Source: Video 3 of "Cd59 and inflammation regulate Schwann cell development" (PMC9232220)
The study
The authors ask what Cd59, a small GPI-anchored protein best known as a complement inhibitor, does in developing Schwann cells (SCs), the myelinating glia of peripheral nerves. They compare wildtype zebrafish with cd59 mutants made by CRISPR/Cas9, using live imaging and fixed-tissue labelling.

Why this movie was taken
It is the wildtype reference for the later of two time-lapse windows, paired with a cd59 mutant movie. A living, anaesthetised sox10:tagrfp fish, embedded in agarose, is filmed by spinning disc confocal (z stacks, x40 water objective). TagRFP fills the cytoplasm of sox10-expressing cells, including SCs along the posterior lateral line nerve. The single panel is in inverted greyscale, so dark means signal. In related Sox10 antibody images, the authors excluded Sox10-positive pigment cells lying outside the nerve. The field covers somites 11–13 (~320 µm). One image every 10 min, from 54 to 75 hours post fertilization; playback 3 frames per second. Magenta arrows are author annotations marking scored events. Scale bar 25 µm.

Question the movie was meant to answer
How do wildtype SCs along this nerve behave over this period, and do any divide, how often and until when?

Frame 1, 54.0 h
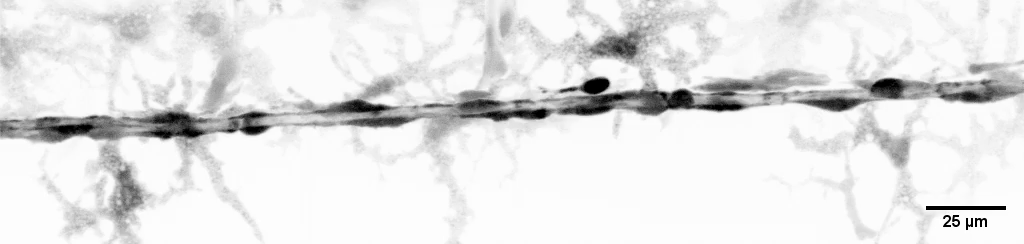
Schwann cells already line the posterior lateral line nerve as a nearly continuous chain, seen here as spindle-shaped, TagRFP-filled cell bodies joined by thin processes running along it. The sensory axons they ensheath are unlabelled, so the paler lanes between the glial strands probably mark where axon bundles run.

From other zebrafish work, sox10-positive neural crest-derived Schwann cells migrate along these axons guided by axonal Neuregulin-1 acting through ErbB receptors, divide on the nerve, sort axons and then begin myelinating around 3 days. The movie therefore spans the expected shift from building cell number to wrapping, and it sets the wildtype division rate against which loss of Cd59 can be judged.

At 54 h most cells are elongated and pressed against the nerve, as expected of glia that have finished colonising this stretch. One cell within the nerve has a compact, rounded body, which could mean it is rounding up for mitosis, but one frame cannot show this. A brighter-expressing oval cell sits just dorsal to the nerve with a thin process along it; its identity is uncertain. The faint, branched cells beyond the nerve are probably sox10-expressing pigment-lineage cells and should not be counted as Schwann cells. No division is evident yet.

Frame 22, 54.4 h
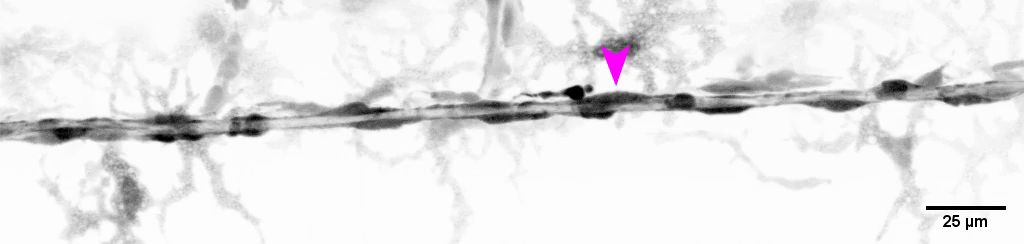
A Schwann cell in the nerve is probably preparing to divide: where the authors have placed their arrow, a smooth, broad cell body now bulges from the dorsal edge. Twenty minutes earlier this stretch was flatter, with a paler cell body slightly further along the nerve, which may be the same cell shifting position. Swelling would fit early mitotic rounding, when a cell retracts and its cortex stiffens before the spindle forms, but no cleavage or paired daughters are visible, so the division itself remains to be shown.

The compact cell I suggested might be rounding for mitosis is still single and has flattened slightly, which weakens that reading.

The bright cell dorsal to the nerve has shrunk and slid about 6 µm along it; its process is now beaded, and a small round body lies behind it. Beading and a shed fragment suggest a dying cell, although a migrating cell leaving debris remains possible. Neighbouring Schwann cells largely hold their positions.

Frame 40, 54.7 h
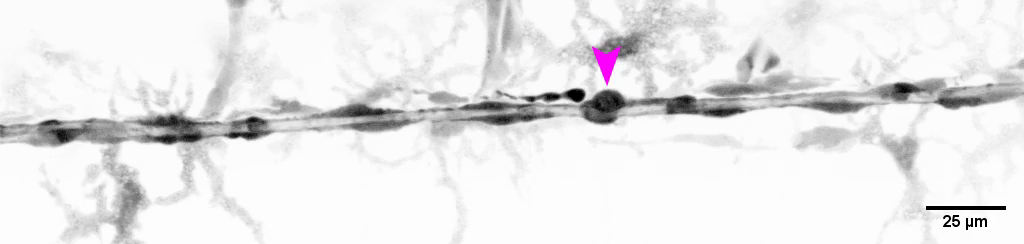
The marked Schwann cell has rounded up, almost certainly to enter mitosis, which supports the earlier suggestion. Its body drew in from a spindle about 20 µm long to a shorter lens, then in the last 10 minutes became a smooth sphere roughly 10 µm across, bulging from the dorsal edge of the nerve. In other cells, loosened adhesions, a contractile actomyosin cortex and osmotic pressure drive this change and make room for the spindle; that is probably the mechanism here. A thin strand still runs along the nerve beside it, perhaps a retained process or a neighbour's.

The cell body bulging ventrally beside it was already there before rounding, so it is a neighbour, not a daughter. No cleavage is visible, and chromosomes are unlabelled, so the mitotic stage is unknown.

The bright dorsal cell keeps its beaded process but its small round companion is gone, leaving its death unproven. Other Schwann cells stay elongated and in place, so rounding is a single-cell event.

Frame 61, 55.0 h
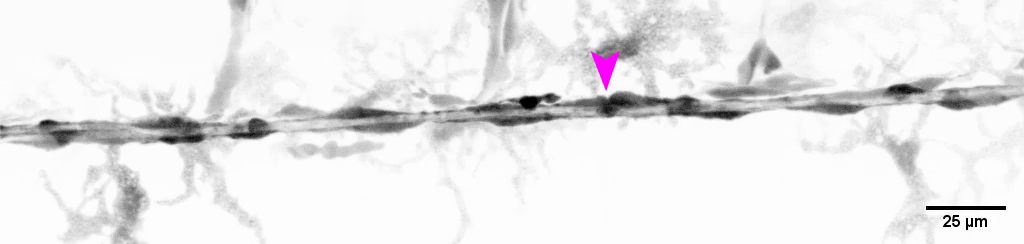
The rounded Schwann cell has almost certainly divided, the first division in this movie. Within 10 minutes of the sphere, two cell bodies lay end to end along the nerve with a notch between them, and that notch persists under the arrow. Anaphase and cytokinesis therefore fell between frames. The daughters' arrangement suggests a spindle roughly parallel to the axons, which would keep both on the nerve. They are already flattening and elongating, probably by relaxing cortical tension and re-adhering. One looks thicker and more strongly labelled, but overlap with the ventral neighbour makes unequal inheritance unsafe to infer. That neighbour also bulges less now, so the small body beneath the notch cannot be confidently assigned.

The bright dorsal cell's main mass moved about 15 µm away from the division, apparently passing from bead to bead along its process. This favours a living, motile cell over my earlier suggestion of death, without proving it. Other Schwann cells mostly hold their positions.

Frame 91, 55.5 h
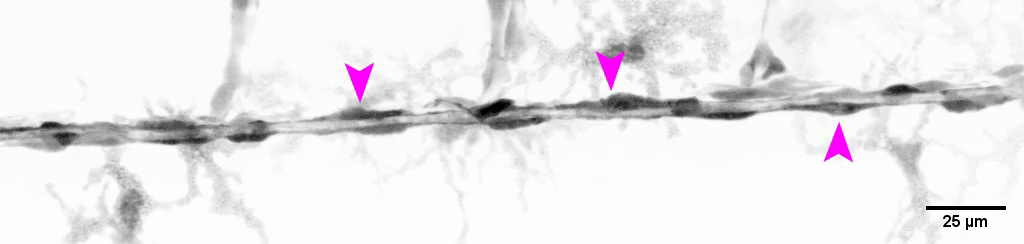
Two more Schwann cells are probably approaching division, judging mainly from the authors' new arrows. The ventral cell beyond the first division has drawn into a slightly shorter, fuller bulge. The dorsal cell on the opposite side of that division is still an elongated spindle with a low hump. Neither has become a sphere or cleaved, so mitosis is not yet shown.

The first division's daughters are settling back onto the nerve. The notch between them has faded and their outlines now blend, consistent with spreading after cytokinesis, so they can no longer be cleanly separated.

The bright dorsal cell drew in its beads, stretched obliquely, then contracted again about 11 µm farther along the nerve, mostly within one 10-minute step, with thin processes ahead. Such rapid, amoeboid shape change strengthens the case for a living, motile cell. It could be a neural crest-derived migrant, or a macrophage carrying engulfed TagRFP; neither can be confirmed here, and it should not be counted as a Schwann cell.

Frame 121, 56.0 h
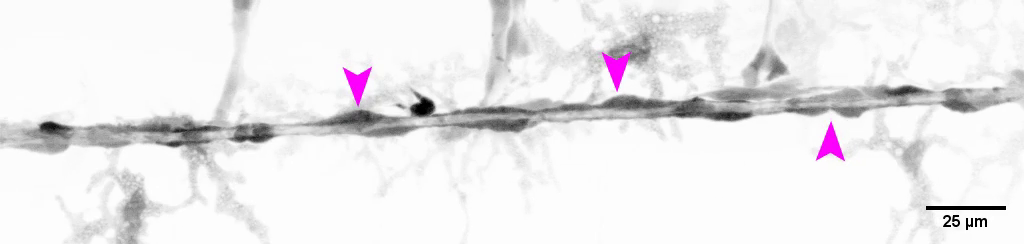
The arrowed ventral Schwann cell has divided, confirming the approach to mitosis suggested earlier. It was still a lens about 23 µm long at 55.7 h; ten minutes later two compact oval daughters lay about 12 µm apart along the nerve, clearly separated. Any full rounding was therefore brief or fell between frames, or the cell divided while still partly elongated. By 56.0 h both daughters had flattened against the nerve, leaving a notch between them, so re-adhesion begins within minutes. As in the first division, daughters aligned with the axons keep both on the nerve.

The arrowed dorsal cell has gathered into a taller hump but remains single, with tapering ends, probably in early rounding. The first division's daughters keep settling.

The bright dorsal cell travelled about 23 µm toward that cell: a process led, the body flowed forward as two joined lobes, then rounded up. This amoeboid cycle makes a macrophage or other migratory cell more plausible than a dying one.

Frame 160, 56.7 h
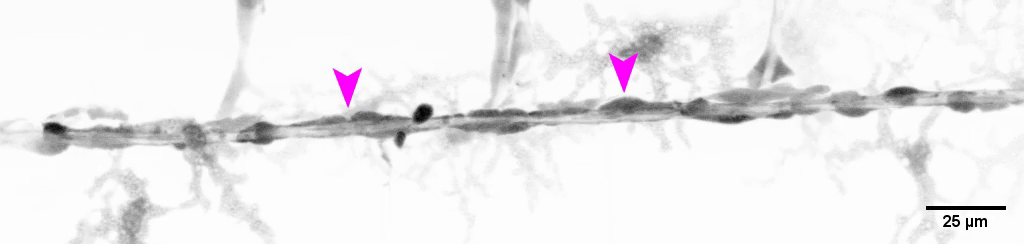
The arrowed dorsal Schwann cell has divided, the third division here, confirming early rounding. By 56.2 h it had pulled in its tapering ends to a smooth oval about 16 µm long; ten minutes later two round daughters about 7 µm across sat side by side along the nerve. Their paler centres may be chromosomes or reforming nuclei excluding TagRFP. Within another 10 minutes both had flattened, leaving a notch. All three divisions have run along the axons, so the elongated nerve may help orient the spindle.

The other arrowed cell, beside the first division's cleft, is slightly fuller but single, so mitosis is unproven. It has stood there as one continuous hump since the first daughters spread, so it may be one of those daughters, or the ventral neighbour that came to overlap it.

The bright dorsal cell withdrew its processes and stayed put as a sphere. Ventral to the nerve, thin branches appeared, lengthened, then gave way to a compact body about 5 µm long. This could be part of the bright cell, a second migrant or debris; its origin is unclear.

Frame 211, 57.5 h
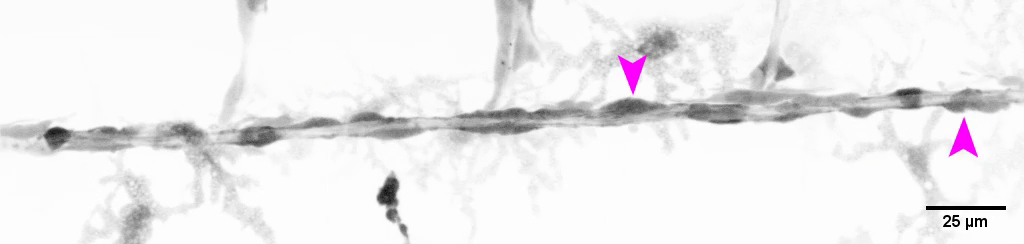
A fourth Schwann cell has divided, on the ventral side of the nerve at the far end from the earlier bright cell. From a low bulge it rounded to a body about 10 µm across by 57.2 h, crossed by a pale bar that is probably a plate of chromosomes excluding TagRFP. By 57.4 h two rounded daughters lay along the nerve with a pale gap, and they are now flattening and blending. Rounding to re-spreading thus again takes roughly half an hour. The other arrowed cell stays full but single.

The bright cell crossed the nerve and left it ventrally, moving about 28 µm. Thin processes extended first, beads then swelled along them as the dorsal sphere emptied, and the mass regathered beyond the nerve. This resolves the earlier doubt: the small ventral body was most likely this cell's leading portion. Such beading suggests cytoplasm squeezed through narrow gaps, though a projection cannot show whether it went through or around the nerve. Nearby Schwann cells stayed in place, and its departure supports a transient migrant, probably a macrophage.

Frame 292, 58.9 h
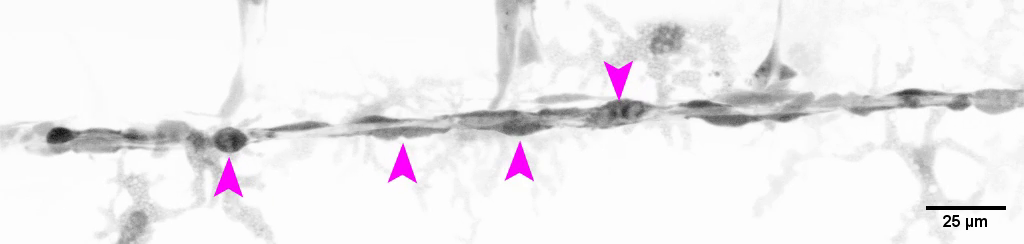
A fifth Schwann cell has divided and two more are in mitosis, so this stretch is in a burst of proliferation. The ventral cell midway along the nerve changed from a spindle to a fuller lens by 58.2 h. At 58.4 h two pale bars lay across it on either side of a dark middle, probably separating anaphase chromosomes excluding TagRFP. By 58.7 h two daughters were already flattened, with a notch between them. It divided without becoming a full sphere, and again along the axons.

The dorsal cell that had long stayed single rounded by 58.7 h and now shows similar pale bars, suggesting chromosome segregation, though no cleavage is visible. It is the hump beside the first division's cleft, so it is either a daughter of that division dividing again after only about 4 h, or the neighbour that overlapped the daughter.

A ventral cell farther back has become a sphere about 10 µm across, shifting roughly 9 µm as it pulled in, probably in mitosis. A fourth arrowed cell is only fuller.

The bright migrant rounded up, extended a tail and left ventrally. Its exit fits a passing cell; its identity remains unresolved.

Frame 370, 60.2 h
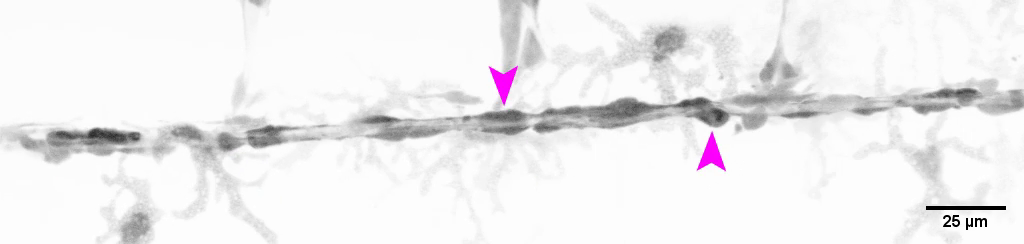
The burst of proliferation continues, with three clear Schwann cell divisions and a probable fourth in just over an hour. The ventral sphere cleaved by 59.1 h into two round daughters joined at a narrow waist. They flattened by 59.3 h, then drew apart from about 6 to 10 µm, leaving a thin strand between them, perhaps an intercellular bridge or an extending process.

The ventral cell that had only been fuller became a compact, rounded body at about 59.2 h and was split by a pale cleft by 59.4 h, again across the nerve, so its daughters lie along it. At the same time the arrowed pale cell at the opposite end divided: a single full oval at 59.2 h, it was two bodies along the nerve at 59.4 h, each crossed by a curved pale bar, probably chromosomes, and both had flattened by 59.7 h. The dorsal cell with pale bars flattened by 59.1 h; this fits completed division, but no distinct cleft separates its daughters.

Farther along, a ventral cell shortened from a spindle to a compact, rounded body by 60.2 h, probably entering mitosis. Two cells cleaving within the same 10 minutes while others are out of step suggests a shared permissive growth signal, possibly axonal Neuregulin-1, without tight synchrony.

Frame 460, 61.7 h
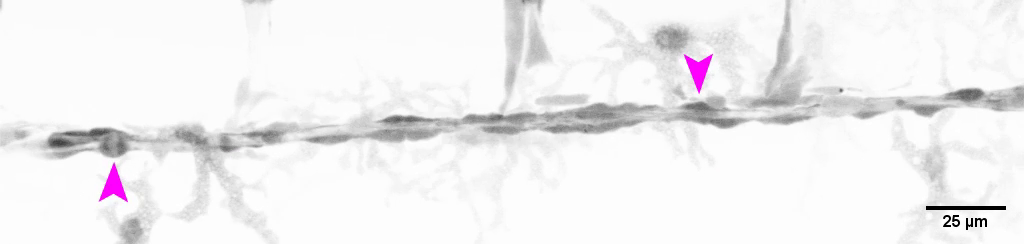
Schwann cell proliferation continues: two more cells have divided and another is in mitosis. The compact ventral cell cleaved by 60.4 h into two oval daughters along the nerve, and they had flattened by 60.7 h. The arrowed dorsal cell rounded into a sphere about 8 µm across at 60.7 h, with pale patches that may be chromosomes excluding TagRFP. By 60.9 h a narrow cleft separated two daughters lying along the nerve, and by 61.2 h they had spread. At the far end, a ventral cell went from flat to round by 61.7 h and is crossed by a pale bar, probably its chromosomes at metaphase. The newly arrowed dorsal cell is only a low hump.

A dim cell just dorsal to the nerve thinned to a thread and regathered almost 40 µm along it, mostly after 60.9 h. It looks like another migrant of unknown identity. Off the nerve, a sox10-expressing cell on a vertical strand gathered into a teardrop by 61.3 h and almost certainly divided: at 61.5 h two bodies lay stacked along the strand with a gap between, and by 61.7 h they had drawn out along it toward the nerve. It should not be counted among the Schwann cells on this nerve.

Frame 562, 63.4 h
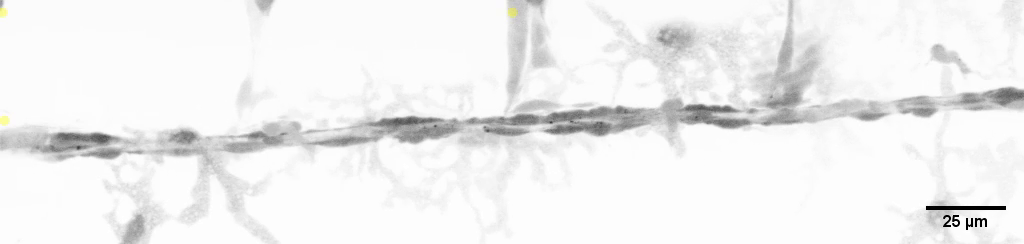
Schwann cell proliferation continues at first, with two more divisions, then pauses: no new rounded or cleaving cell appears along the nerve from 62.6 to 63.4 h. The ventral sphere at the far end had split into two bodies along the nerve by 62.0 h, and they had flattened by 62.3 h. The arrowed dorsal cell was a low hump until 61.9 h, then a full lens crossed by a pale bar at 62.0–62.1 h. By 62.2 h it had become two round daughters, each crossed by a pale bar, probably chromosomes excluding TagRFP. They had flattened by 62.5 h. The pause is too short to mean that division has ended.

Away from the nerve, a sox10-expressing cell beside a vertical strand rounded at 62.4 h and split into two stacked bodies by 62.6 h, dividing along the strand as the other strand cell had. Neither belongs to this nerve's count.

A dim migrant, perhaps the one seen earlier, sent a process dorsally, flowed into it and left the nerve by 63.1 h. Near the opposite end from the ventral division, a strongly labelled Schwann cell elongated after 62.8 h, and its main mass apparently slid about 10 µm, suggesting that these glia still adjust their spacing.

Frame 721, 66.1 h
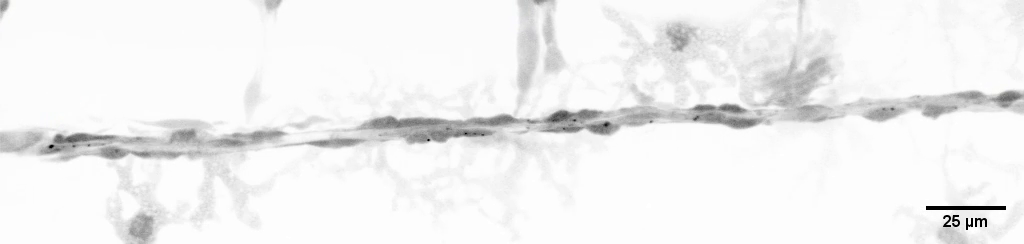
Schwann cell division resumes after the short pause but looks sparser, with two clear divisions in about 2.7 h. At the far dorsal end, a cell had gathered into a hump by 64.3 h and rounded by 64.7 h, with a pale band that is probably chromosomes excluding TagRFP. At 64.8–64.9 h two round daughters lay end to end along the nerve, one partly beyond the field edge, and by 65.1 h they had flattened. At the opposite end, the arrowed cell shortened by 65.1 h, became a sphere about 8 µm across with a pale bar at 65.2 h, and by 65.4 h had split into two round daughters along the nerve. A notch between them persisted as they flattened by 65.7 h. Two events are too few to establish a decline.

A dim migrant straddling the nerve barely moved until 63.9 h, then squeezed out ventrally as a beaded chain, regathered as a lobed body and left the field by about 65.6 h. Schwann cells beside its path stayed in place.

Dense puncta within the nerve change position between frames. They may be TagRFP accumulating in lysosomes or engulfed debris, but neither can be confirmed here.

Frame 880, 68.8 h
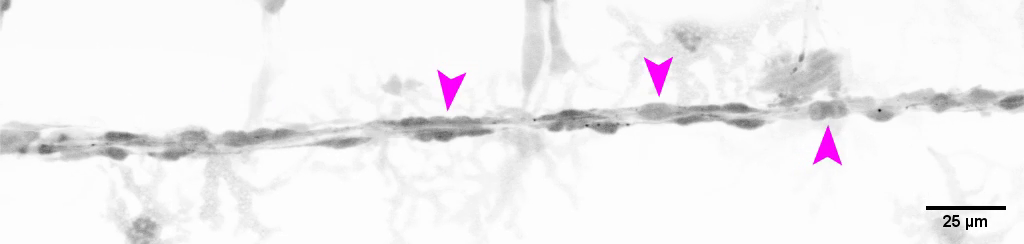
Schwann cells enter another cluster of mitoses after almost three hours without a cleavage (65.4 to 68.3 h), so the sparser rate noted earlier was not a lasting decline. Three cells divide here. The arrowed cell toward the opposite end gathered into a full oval by 68.2 h and was two rounded daughters at 68.3 h. The middle arrowed cell rose to a sphere at 68.3 h and split into two round daughters along the nerve at 68.5 h; both pairs have since flattened. The ventral arrowed cell was only modestly full at 68.3 h, but by 68.8 h it is two round daughters about 6 µm apart along the nerve. The newly arrowed dorsal cell is a pale, full oval, perhaps rounding.

Another dorsal Schwann cell left its neighbour and slid nearly 30 µm along the nerve. A thin process led from 67.0 h, then the cell body followed, as expected if the cell pulls its nucleus forward. Schwann cells therefore still redistribute, perhaps filling gaps between dividing neighbours.

A dim migrant lingered dorsally, then moved off behind a leading process after 67.9 h.

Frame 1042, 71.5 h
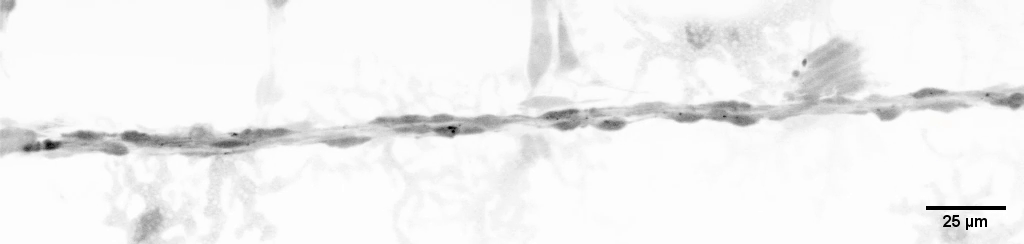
Schwann cells finish the latest cluster of mitoses and add one more. By 71.5 h every cell along the nerve is flattened, though such lulls have ended before. The ventral daughters had spread against the nerve by 69.2 h. The arrowed dorsal cell rounded fully at 69.2 h, split into two round daughters lying along the nerve at 69.3–69.4 h, and had flattened by 69.7 h.

Beyond the striated patch, toward the end where a cell divided at 64.8 h, a ventral Schwann cell became a sphere about 7 µm across by 70.0 h and stayed round until about 70.8 h, with a paler middle that is probably chromosomes. It then broadened along the nerve, with pale bars on either side of a dark middle, as expected of anaphase, and was flat by 71.0 h. Its daughters are not separately resolved. About 50 minutes as a sphere is much longer than the 10–20 minutes of most others, perhaps from delayed chromosome alignment.

A dim cell just dorsal to the nerve thinned to a thread at 70.8 h and regathered almost 20 µm farther along by 71.3 h, probably another migrant. Dense puncta have enlarged in some nerve cells; lysosomal accumulation or engulfed debris remains possible.

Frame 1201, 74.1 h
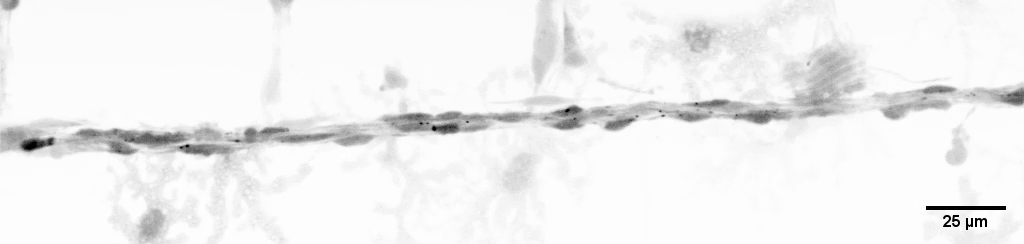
Schwann cells have probably entered their longest lull in division so far. From 71.5 to 74.1 h none becomes a clear sphere or cleaves, and no arrow marks a candidate. Just over 3 h have now passed since the last anaphase at about 70.9 h, only slightly longer than the 65.4–68.3 h gap, but this comes near the age when, in other zebrafish work, these glia begin expressing the myelination regulator egr2b (72 h; PMC3520773), so a shift out of the cell cycle is plausible. Myelin itself is not labelled.

The Schwann cells still adjust their positions. Near the striated patch, a dorsal and a ventral cell slide about 5 µm in opposite directions, which drift of the fish cannot explain. Dense puncta become more widespread along the nerve and keep changing place, consistent with vesicles or lysosomes moving through thin processes, though engulfed debris remains possible.

Ventral to the nerve, another probable migrant appears as a rounded head on a thin stalk by 72.0 h, breaks into beads by 72.6 h, and gathers into a rounded body on a stalk by 74.1 h. This repeats the earlier migrant's beaded crossing, but its origin is unclear.

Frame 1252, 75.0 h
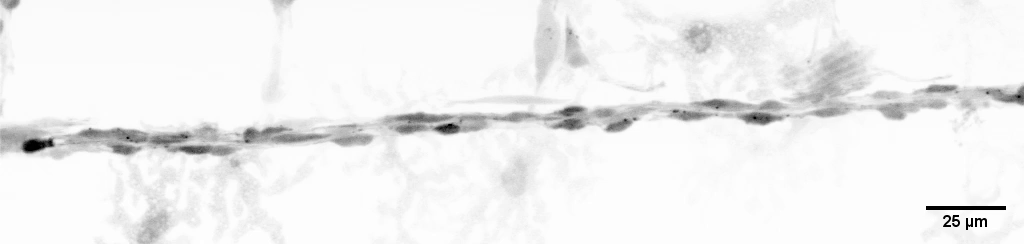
Schwann cells complete the recording without another division: none becomes a sphere or cleaves through 75.0 h, so about 4 h have passed since the last anaphase near 70.9 h, the longest gap here. After twenty divisions before it, this fits wildtype cells leaving the cell cycle near the onset of wrapping. The movie ends too soon to exclude another burst, and in other work wildtype fish still gain Sox10-positive cells on this nerve between 3 and 4 days (inferred from PMC3520773).

Beside the striated patch, a dorsal Schwann cell grows fuller from 74.6 h while a ventral one gathers its body about 4 µm farther along, leaving only a thin strand to its neighbour. Modest spacing adjustments therefore continue; the fuller cell alone is not evidence of mitosis.

Dense puncta remain about as numerous as at 74 h, so whatever they contain persists as the cells stop dividing.

The ventral migrant forks, thins and leaves faint fragments by 75.0 h, so departure and breakup are both possible. Another pale, lobed cell appears ventrally only at about 74.7 h, suggesting rapid passage.

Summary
Schwann cells ensheathe the posterior lateral line nerve and, in this wildtype fish, keep increasing their number there after colonising it. At 54.0 h they form a chain of spindle-shaped cells. Individual cells then shorten, usually round up, cleave along the nerve and flatten back onto it, often within half an hour, while neighbours mostly stay in place. I count twenty divisions: separate daughters are resolved in eighteen, and two (58.9 and 70.9 h) show what look like separating chromosomes but no clear cleft. Thirteen fall between 54.8 and 62.2 h, two follow at 64.8 and 65.4 h, and five more run from 68.3 to about 70.9 h. None is visible from then to 75.0 h.

The cells also redistribute: one slides nearly 30 µm between 66.1 and 68.8 h. By 75.0 h, compact cell bodies sit closely spaced on both sides of the nerve. In other zebrafish work, blocking ErbB receptors from 48 h lowers Schwann cell proliferation on this nerve (PMC3957165), and the myelination regulator egr2b is expressed there by 72 h (PMC3520773). Neither signalling nor myelin is labelled here. Brighter or dimmer migrants of unknown identity cross the nerve repeatedly.

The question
Wildtype Schwann cells do divide, and this is answered clearly: examples are the daughters at 55.8, 56.3, 57.4, 59.1, 59.4, 60.9, 62.2, 64.8, 65.4, 68.3 and 69.4 h.

How often is answered well for this fish. Twenty events in 21 h over ~320 µm is roughly 1 per hour: about 1.5 per hour before 62.6 h, 0.8 between then and 70.9 h, and none after. Gaps of 2.6 h and 2.9 h separate the clusters. Two divisions of sox10-expressing cells off the nerve (61.5 and 62.6 h) are excluded. Overlap and 10-minute sampling could hide a brief mitosis, and I relied partly on the authors' arrows.

Until when is partial. The last division occurs at about 70.9 h, but a 4 h lull in one fish cannot prove cell-cycle exit. The effect of Cd59 requires the mutant movie.

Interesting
1. Resolved Schwann cell divisions run along the axons, even when cells barely round (58.4–58.7 h), and the two off-nerve cells likewise divide along their strands. Tissue geometry or adhesion may orient the spindle, keeping both daughters on axons. The pattern is secure, the mechanism a guess. Test: image labelled spindles and chromosomes in three dimensions, then ablate axons locally.

2. The cell dividing at 58.9 h is continuous with a body beside the first division's cleft. It may be a daughter dividing again after only 4 h, although an overlapping neighbour is possible. Test: photoconvert one daughter just after cleavage and follow it.

3. Motile cells leave the nerve as beaded chains (57.1–57.5 and about 64–65 h), suggesting passage through tight gaps. Movement is clear; identity is not. They could be macrophages carrying TagRFP or sox10-lineage migrants. Test: combine the reporter with an mpeg1 macrophage line and labelled axons.

4. A Schwann cell slides nearly 30 µm behind a leading process (67.0–68.8 h), and smaller shifts continue. This may even out glial spacing after divisions. The slide is clear, its purpose speculative. Test: track labelled nuclei, then ablate one Schwann cell or block division and ask whether neighbours move to fill the gap.

